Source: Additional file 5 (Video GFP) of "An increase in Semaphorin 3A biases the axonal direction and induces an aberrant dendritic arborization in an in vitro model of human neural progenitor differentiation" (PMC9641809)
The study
The authors use cultured human neural progenitors, which begin to polarise and form an axon growth cone about 48 h after plating, to test how raised levels of the secreted guidance protein Semaphorin 3A (Sema 3A) affect young neurons. In one approach, the progenitors receive medium taken from human microglia transfected with Sema 3A.

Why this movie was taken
It is one of the comparison conditions in a set of three live recordings. Here the medium comes from microglia transfected with an empty GFP vector; the other two films use medium from Sema 3A-overexpressing or non-transfected microglia. The progenitors had spent 48 h in half Neurobasal/B27 and half E8 microglia growth medium. A single greyscale panel shows label-free phase gradient contrast (20x objective, 37 °C, 5% CO2); no fluorescence is shown. The methods state 24 frames at 5 min intervals and the caption a 60 min exposure, but this file has 16 frames and no printed clock, so its exact timing is unsure. Scale bar 20 µm.

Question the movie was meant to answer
What do the progenitors' cell bodies and axons do during exposure to medium from GFP-transfected microglia?

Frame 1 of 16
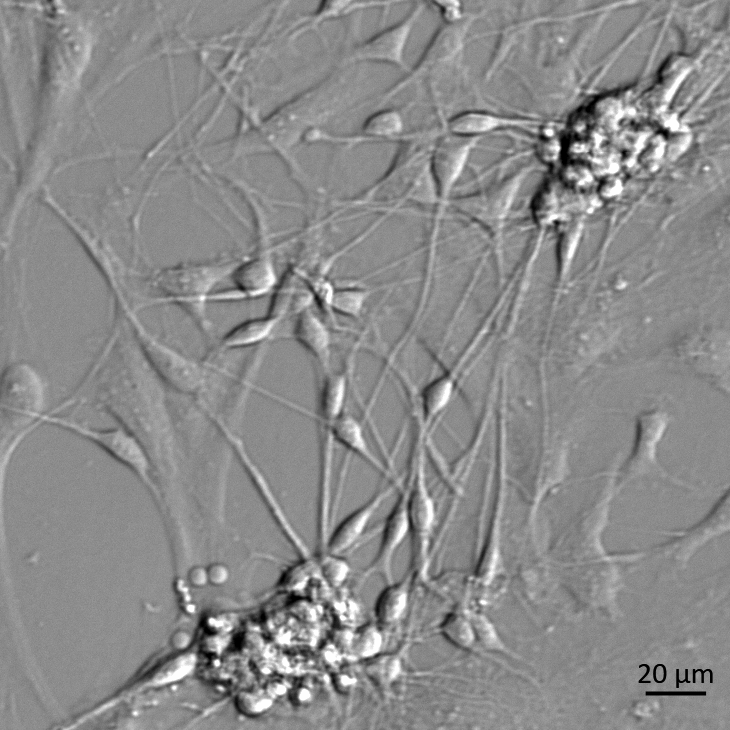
Human neural progenitors, already 48 h in mixed neuronal and microglial medium, have built a network of neurites between two dense cell aggregates. Spindle-shaped cells with one or two leading processes lie along the bundles joining the aggregates, a form that suits young neurons polarising or migrating along neighbours' neurites, though one frame cannot show movement. Broad, thin cells spread beneath them are probably less differentiated or glia-like progenitors serving as a substrate. With no markers, these identities and the axon-dendrite distinction rest on shape alone.

Such neurites normally hold their length through bundled microtubules and adhesion, while actin in the growth cone drives advance or retreat. In other neurons, Sema 3A binds neuropilin-1 and plexin-A, and the signal collapses growth cone actin and destabilises microtubules. Medium from GFP-vector microglia lacks the engineered Sema 3A excess but carries other microglial secretions and any effect of transfection, so it tests whether those alone disturb the cells.

At the start the network looks intact: the neurites running into the lower aggregate are straight, probably under tension, and most cell bodies outside the aggregates are smooth and attached. The few small spheres beside that aggregate may be dying cells or shed fragments, so some stress may predate this recording.

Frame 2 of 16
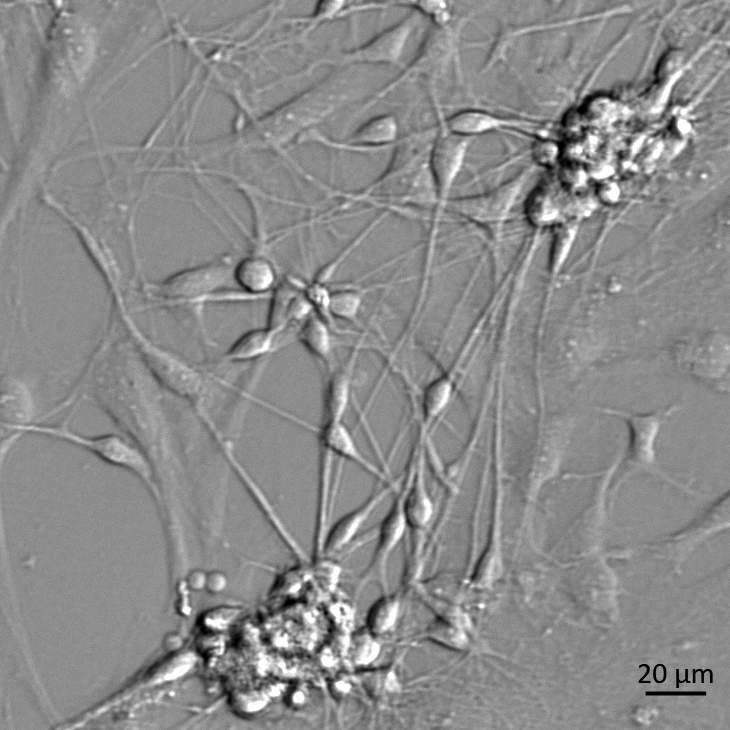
The neurite network holds while individual cells reshape along it, so this interval shows local remodelling rather than general collapse. The long neurites entering the lower aggregate stay straight and anchored, which suggests their microtubule cores and adhesions still bear tension.

Several spindle cells shift slightly along their bundles, and one near the lower aggregate shortens into a rounder body. This would fit the stop-and-go somal movement of migrating young neurons, in which actomyosin pulls the body along a process, but two frames cannot establish directed travel. On the right, a tapered cell has spread short processes sideways from its top, so protrusion is still active. Beside the central cluster, a cell has rounded into a smooth sphere. With no blebs visible, it may be entering mitosis, but loss of adhesion or early death is also possible; later division, respreading or fragmentation would decide. None of this can yet be attributed to the microglial medium.

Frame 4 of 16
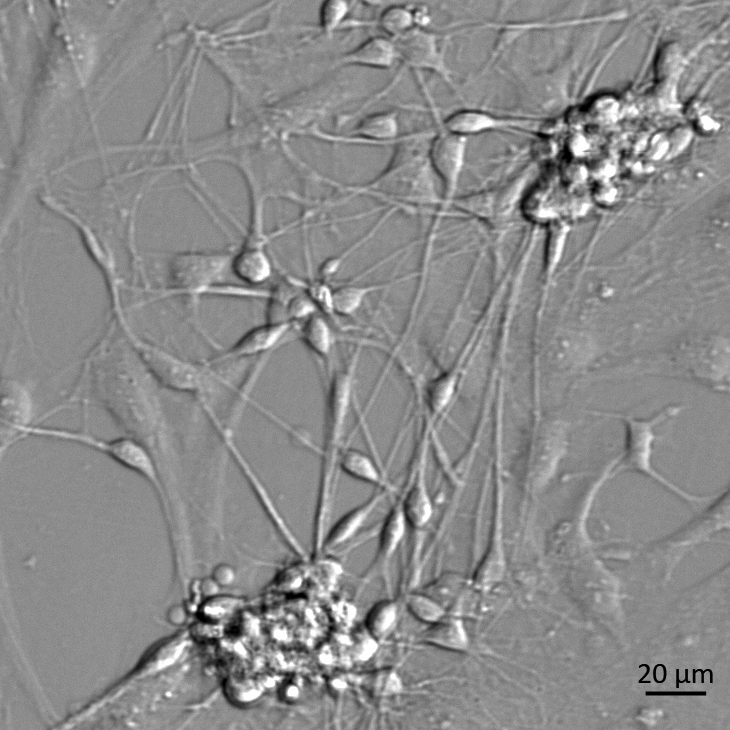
Young neurons are translocating along the neurite scaffold while the scaffold itself holds, which supports the earlier reading of migration. The cell on the central vertical bundle slides off it onto an oblique neurite, about 10 µm toward the neighbouring bundle. It covers about 3.5 µm in the first step and 6.5 µm in the second, but the whole field changes more in alternate steps, as if every third timepoint had been left out, so the second step is probably twice as long and the pace steady. As it leaves, the two strands below it merge into one and the spindle cell above stretches thinner. Probably its lower process withdrew or zippered against the bundle, while actomyosin and microtubule motors carried the nucleus and soma into the remaining process.

The neuron on the left also advances along its own process. In the upper left, a neurite junction shifts and its strands straighten into a taut fan, suggesting that cells are pulling on the network.

The rounded cell has not divided or fragmented. It keeps a process and becomes more teardrop-shaped, so complete detachment is less likely, though mitosis remains possible. These shifts are local, without widespread neurite retraction.

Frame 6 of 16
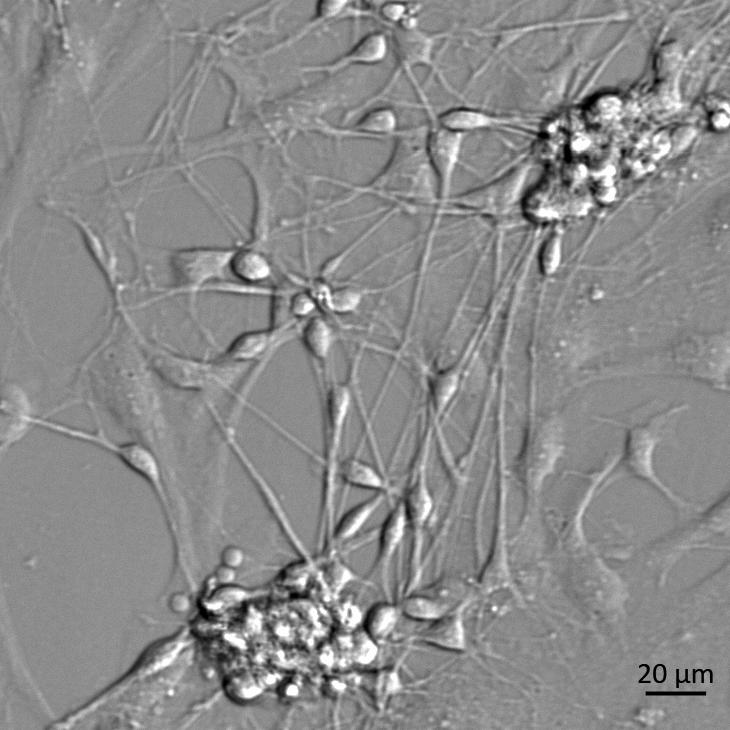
Cell bodies are moving along neurites that mostly hold; more changes in the second step, but that is probably the longer one, so it need not mean a burst of activity. At the lower edge of the upper aggregate, a soma that began as a broad wedge becomes a distinct spindle, tethered by a short process and lying on the descending neurite. It is probably beginning to leave the aggregate, as actomyosin and microtubule motors carry the nucleus into its leading process. The uppermost neuron likewise gathers from a broad wedge into a compact soma with a clear process ahead of it. The spindle cell left of the central cluster moves a few micrometres outward and shortens, while the cell that slid onto the oblique neurite slows to about 3 µm, matching stop-and-go migration.

The upper-left junction shifts several micrometres and its taut fan loosens, so an adhesion there probably slipped. On the central bundle, two strands fork apart near the lower aggregate, so the merger noted earlier was probably not lasting zippering.

The rounded cell still has not divided or fragmented. A cell already bulging from the upper aggregate's outer edge becomes rounder, but the long neurites persist, arguing against general collapse.

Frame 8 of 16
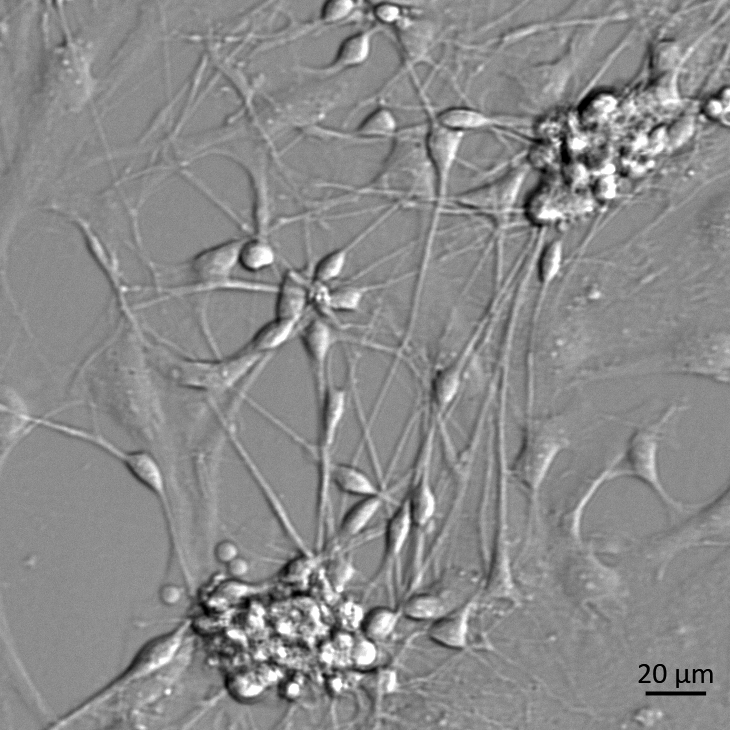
Young neurons are regrouping around the central cluster, and their movement is reversible as well as stop-and-go. The spindle cell that had moved outward now turns back, travelling about 8 µm toward the cluster, nearly all in the first step, which is probably the shorter one, so this is a true rapid jump. Beside it, a small round soma flattens into an elongated body. On the cluster's far side, the slender swelling at the base of the oblique neurite enlarges in the second step into a full spindle soma. It probably squeezed out of the cluster as actomyosin and motors moved its nucleus into that process; a division is less likely, since no cleavage is seen.

The rounded cell becomes more spherical and still does not divide, while its flat neighbour contracts. In the upper left, the strand fan collapses and rearranges, so weakly attached neurites are being lost or re-bundled there. The central strands stay forked just above the lower aggregate. The diagonal bundle entering that aggregate stays straight, but its outer half has become fainter than at the start while the half nearer the aggregate stays thick, so some of its neurites may have withdrawn toward the aggregate. The main neurites still persist, so medium from GFP-transfected microglia permits both motility and network stability.

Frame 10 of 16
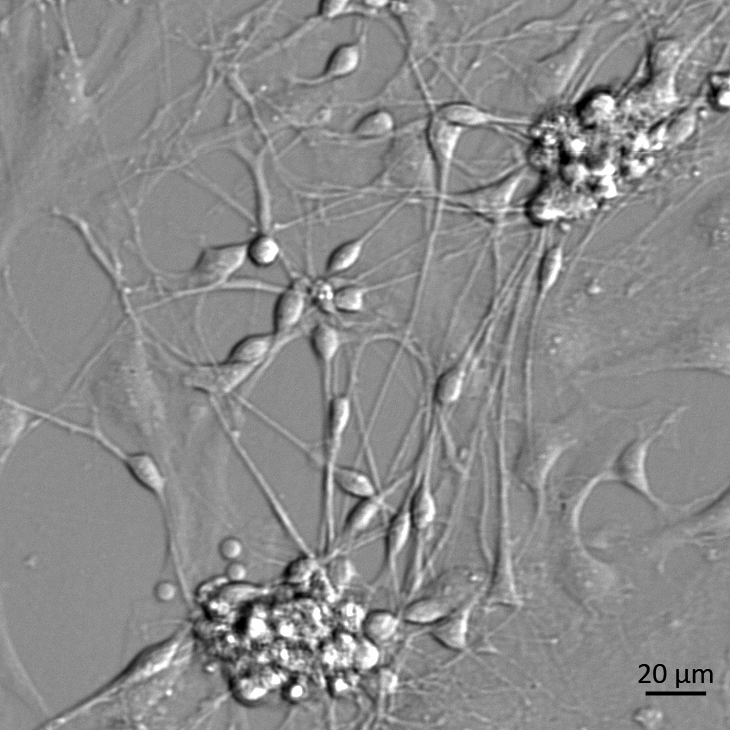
Young neurons are dispersing again from the central cluster, so the earlier return was a temporary reversal. The spindle cell that had come back moves out again by 8 to 10 µm, slightly more of it in the first step although that is probably the shorter one, so it starts fast and then slows. On the opposite side, the newly emerged soma advances about 6 µm along the oblique neurite. Its directed travel favours escape from the cluster by somal translocation. The cell at the cluster's lower edge rounds slightly while keeping its process, probably as the cortex contracts.

Between the cluster and the neighbouring bundle, fine branched neurites rearrange and leave a smooth, bowed strand in the second step. Branches holding it taut have probably let go or re-bundled, leaving membrane and cytoskeleton slack. In the upper left, the fallen fan gathers into a thicker cord.

The spherical cell still shows neither cleavage nor blebbing and stays in contact with its thick process. The main neurites to the lower aggregate remain anchored, so remodelling continues without general axonal collapse.

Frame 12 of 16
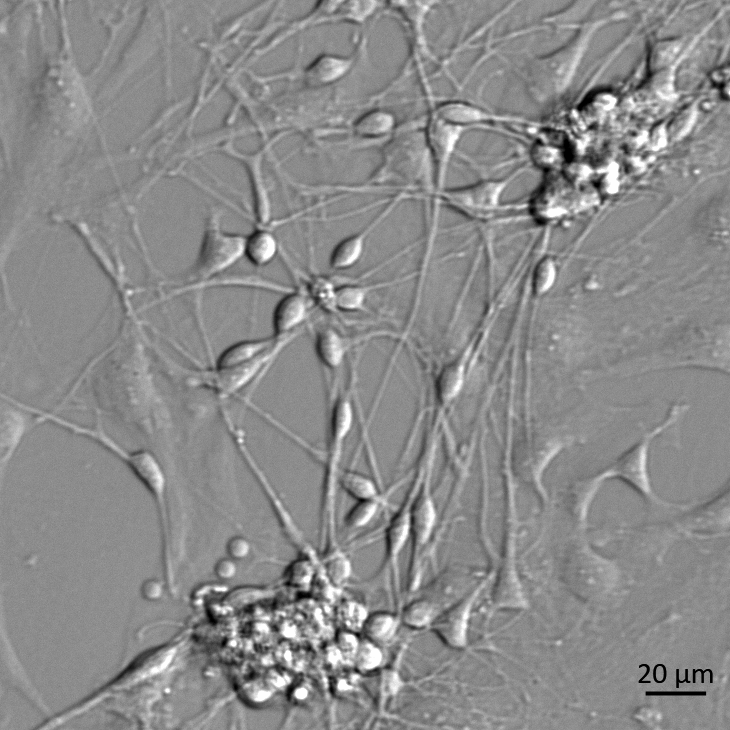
Several cells are drawing in their spread edges while most of the neurite network holds. The flat cell bridging to the upper aggregate withdraws a few micrometres, opening a gap but keeping thin processes as tethers. Left of the central cluster, a broad, flat cell that has been narrowing gradually draws its far edge in by a further 8 µm or so, forming a compact spindle beside its neighbour. Probably lamellar adhesions release and actomyosin pulls the edges in. The diagonal bundle running from this cell to the lower aggregate also changes: its lower end spreads and frays where it enters the aggregate, and small beads stand out at its upper end. Some of its neurites are probably loosening or withdrawing, though a continuous strand remains.

Translocation continues: the uppermost neuron's soma moves about 6 µm along its process over both steps. The soma below the upper aggregate advances about 3 µm and shortens, supporting its departure, whereas the one on the oblique neurite first stretches forward, then rounds up, with a net gain of only about 2 µm.

The neuron on the left now seems to have its process toward the lower aggregate ending just short of it, suggesting lost contact. The spherical cell remains undivided and unfragmented, while its flat neighbour raises a pointed protrusion. Retraction is therefore local, alongside protrusion and movement, without general axonal collapse.

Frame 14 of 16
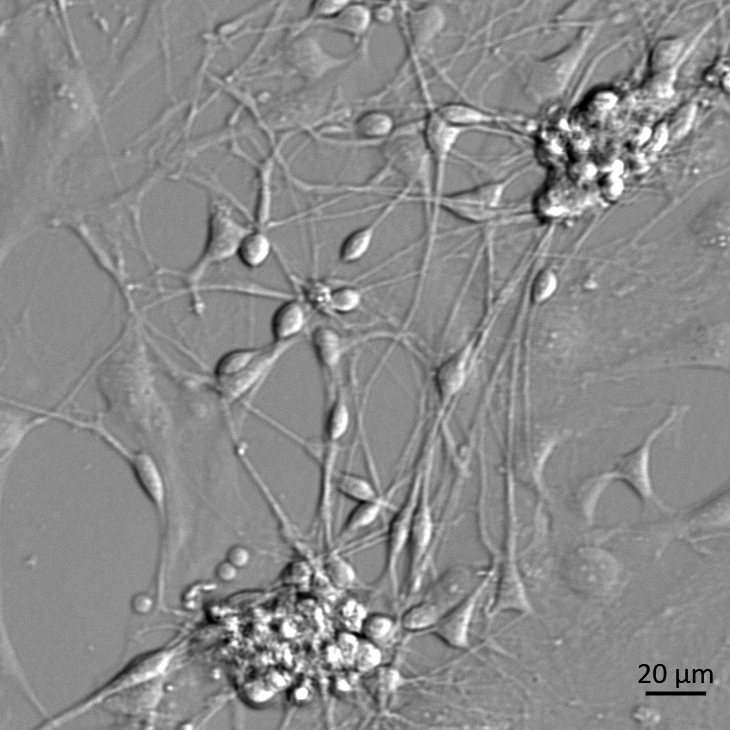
The flat cell beside the spherical one has probably lost a distant attachment. A thin strand ran about 30 µm from its base, past the crossing neurite, to the cells left of the cluster; it is still continuous, and thicker near its base, after the first step. After the second it is gone beyond a short, thick stump with a bright knobbed tip. That favours detachment and recoil, with the knob as a retraction bulb, over new outgrowth, although the break itself falls between frames. Meanwhile the cell's opposite edge ruffles and extends, so it protrudes at one end as it withdraws at the other.

The uppermost neuron stops translocating and flattens into a broad, low-contrast shape, probably by spreading adhesions on the cells beneath. On the right, the tapered cell's curved process separates from the flat cell below, so that contact probably released.

The oblique-neurite soma resumes its advance by about 4 µm, and the one leaving the upper aggregate moves a further 3 µm. The left neuron's tip now appears joined by a fine thread to the lower aggregate's edge, so full loss of contact is doubtful.

The spherical cell remains undivided, making mitosis less convincing. The main neurites still hold, although the diagonal bundle into the lower aggregate is thinner and more irregular.

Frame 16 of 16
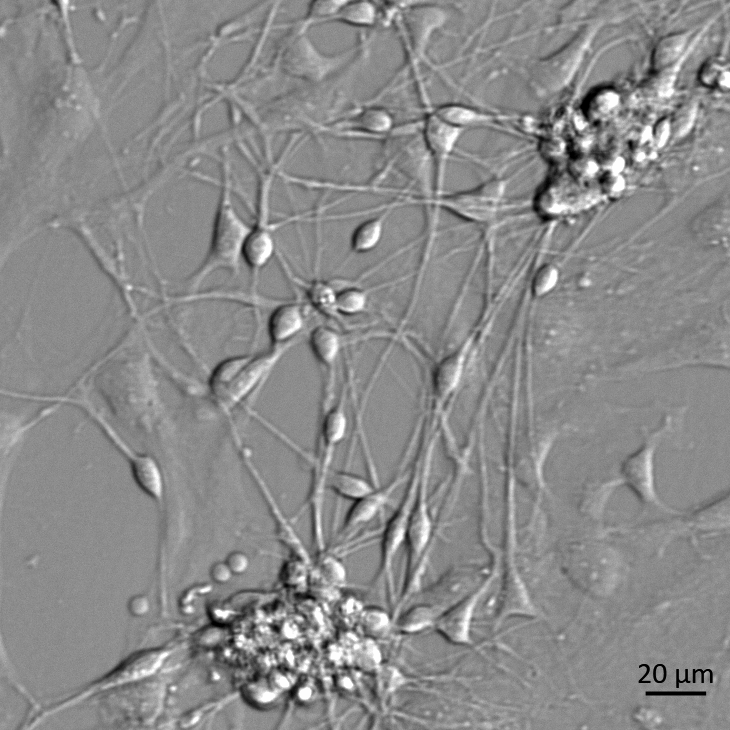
The flat cell beside the spherical one completes the withdrawal of its detached process: the knob and the stump beyond the crossing neurite are gone, leaving two short, thin basal processes. Its body narrows along the neighbouring neurite and ends in a long pointed process at the opposite end, where protrusion had already begun before the strand broke. Contraction at the released end and extension at the other therefore fit a cell re-polarising toward its remaining attachments. The spherical cell becomes tapered along its neurite, still undivided, so it is more likely a rounded migratory soma than a mitotic cell.

The oblique-neurite soma advances another 4 µm. The soma below the upper aggregate instead slips back about 2 µm, so its departure is not steady. The bend in the left neuron's rear process, where it had a side branch, shifts about 9 µm, mostly in the second step, probably as tension pulled a weak adhesion loose. The tapered cell on the right contracts, leaving thinner processes.

By the end, the main neurites still reach the lower aggregate, but the diagonal bundle has become a thin, beaded strand and the fork in the central strands has closed. In this film, GFP-vector medium is compatible with motile somata and local retraction without general axonal collapse; any relative effect needs the companion films.

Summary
Young human neurons use a tensioned neurite network as both wiring and track. Stable bundles probably depend on microtubules and adhesions, while actomyosin and motors move somata along them. The field changes more in every other step, as if every third of the 24 planned timepoints had been left out; the 16 frames then span 23 intervals, 115 min at the stated 5 min, or 60 min if the caption is right. By frame 4 (25 or 13 min), one soma had slid about 10 µm from the central bundle onto a crossing neurite. Another, already a small swelling at the central cluster's edge, enlarged by frame 8 (55 or 29 min), then travelled about 16 µm outward by frame 16, roughly 16 µm/h, or 30 µm/h on the shorter clock. Mouse cortical neurons moving on fibres in culture average about 50 µm/h, with a slow group at 6–26 µm/h (PMC2440755). A soma also separated from the upper aggregate and moved about 9 µm, with a slight late reversal. The uppermost neuron translocated until frame 12 (85 or 44 min), then flattened. Meanwhile a broad cell left of the cluster gathered by about 20 µm into a compact body, the upper-left neurite fan collapsed and re-bundled, and the diagonal bundle into the lower aggregate thinned progressively. The main bundles reaching that aggregate stayed connected throughout.

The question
In medium from GFP-transfected microglia, progenitor somata stayed motile and most remained smooth and attached. They moved along neurites, paused, reversed, rounded or spread (frames 4, 8, 12 and 16). Long neurites, presumed to include axons, mostly kept their length and anchorage from frame 1 to frame 16. Retraction was local: the upper-left fan, the broad cell's edges, the right-hand tapered cell's curved process, the strand lost by the flat cell at frame 14, and part of the diagonal bundle, which thinned without breaking. This answers the question partly. Soma behaviour is clear, but no marker distinguishes axons, few growth cones can be resolved, and the clock is uncertain. In the companion film with non-transfected medium a soma also travels along a neurite, so such motility is not peculiar to GFP-vector medium; one sparser field cannot show whether rates differ.

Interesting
1. The rounded soma beside the flat cell never divided or blebbed, yet shifted about 10 µm along its neurite and became tapered by frame 16. Rounding may be a low-adhesion phase of translocation. Moderately sure; test with nuclear and centrosome labels plus myosin II inhibition.

2. The flat cell beside it had a long thin strand until frame 13, only a knobbed stump at frame 14 and none by frame 16, while its opposite end, already protruding by frame 12, lengthened. Loss of one attachment with recoil probably favoured extension toward the others. Moderately sure of the recoil, less of the link; test with actin and microtubule reporters at shorter intervals, and by cutting such a strand with a laser.

3. Central strands merged by frame 4, forked near the lower aggregate by frame 6, stayed forked through frame 12 and closed by frame 16. In mouse olfactory axons, zippering is set by axon–axon adhesion against tension (PMC5478281); the same balance could remodel bundles here without axon growth. Moderately sure, since strands might merely overlap in projection; test with sparse membrane labelling in 3D, NCAM or L1 blockade, and laser cutting to measure recoil.

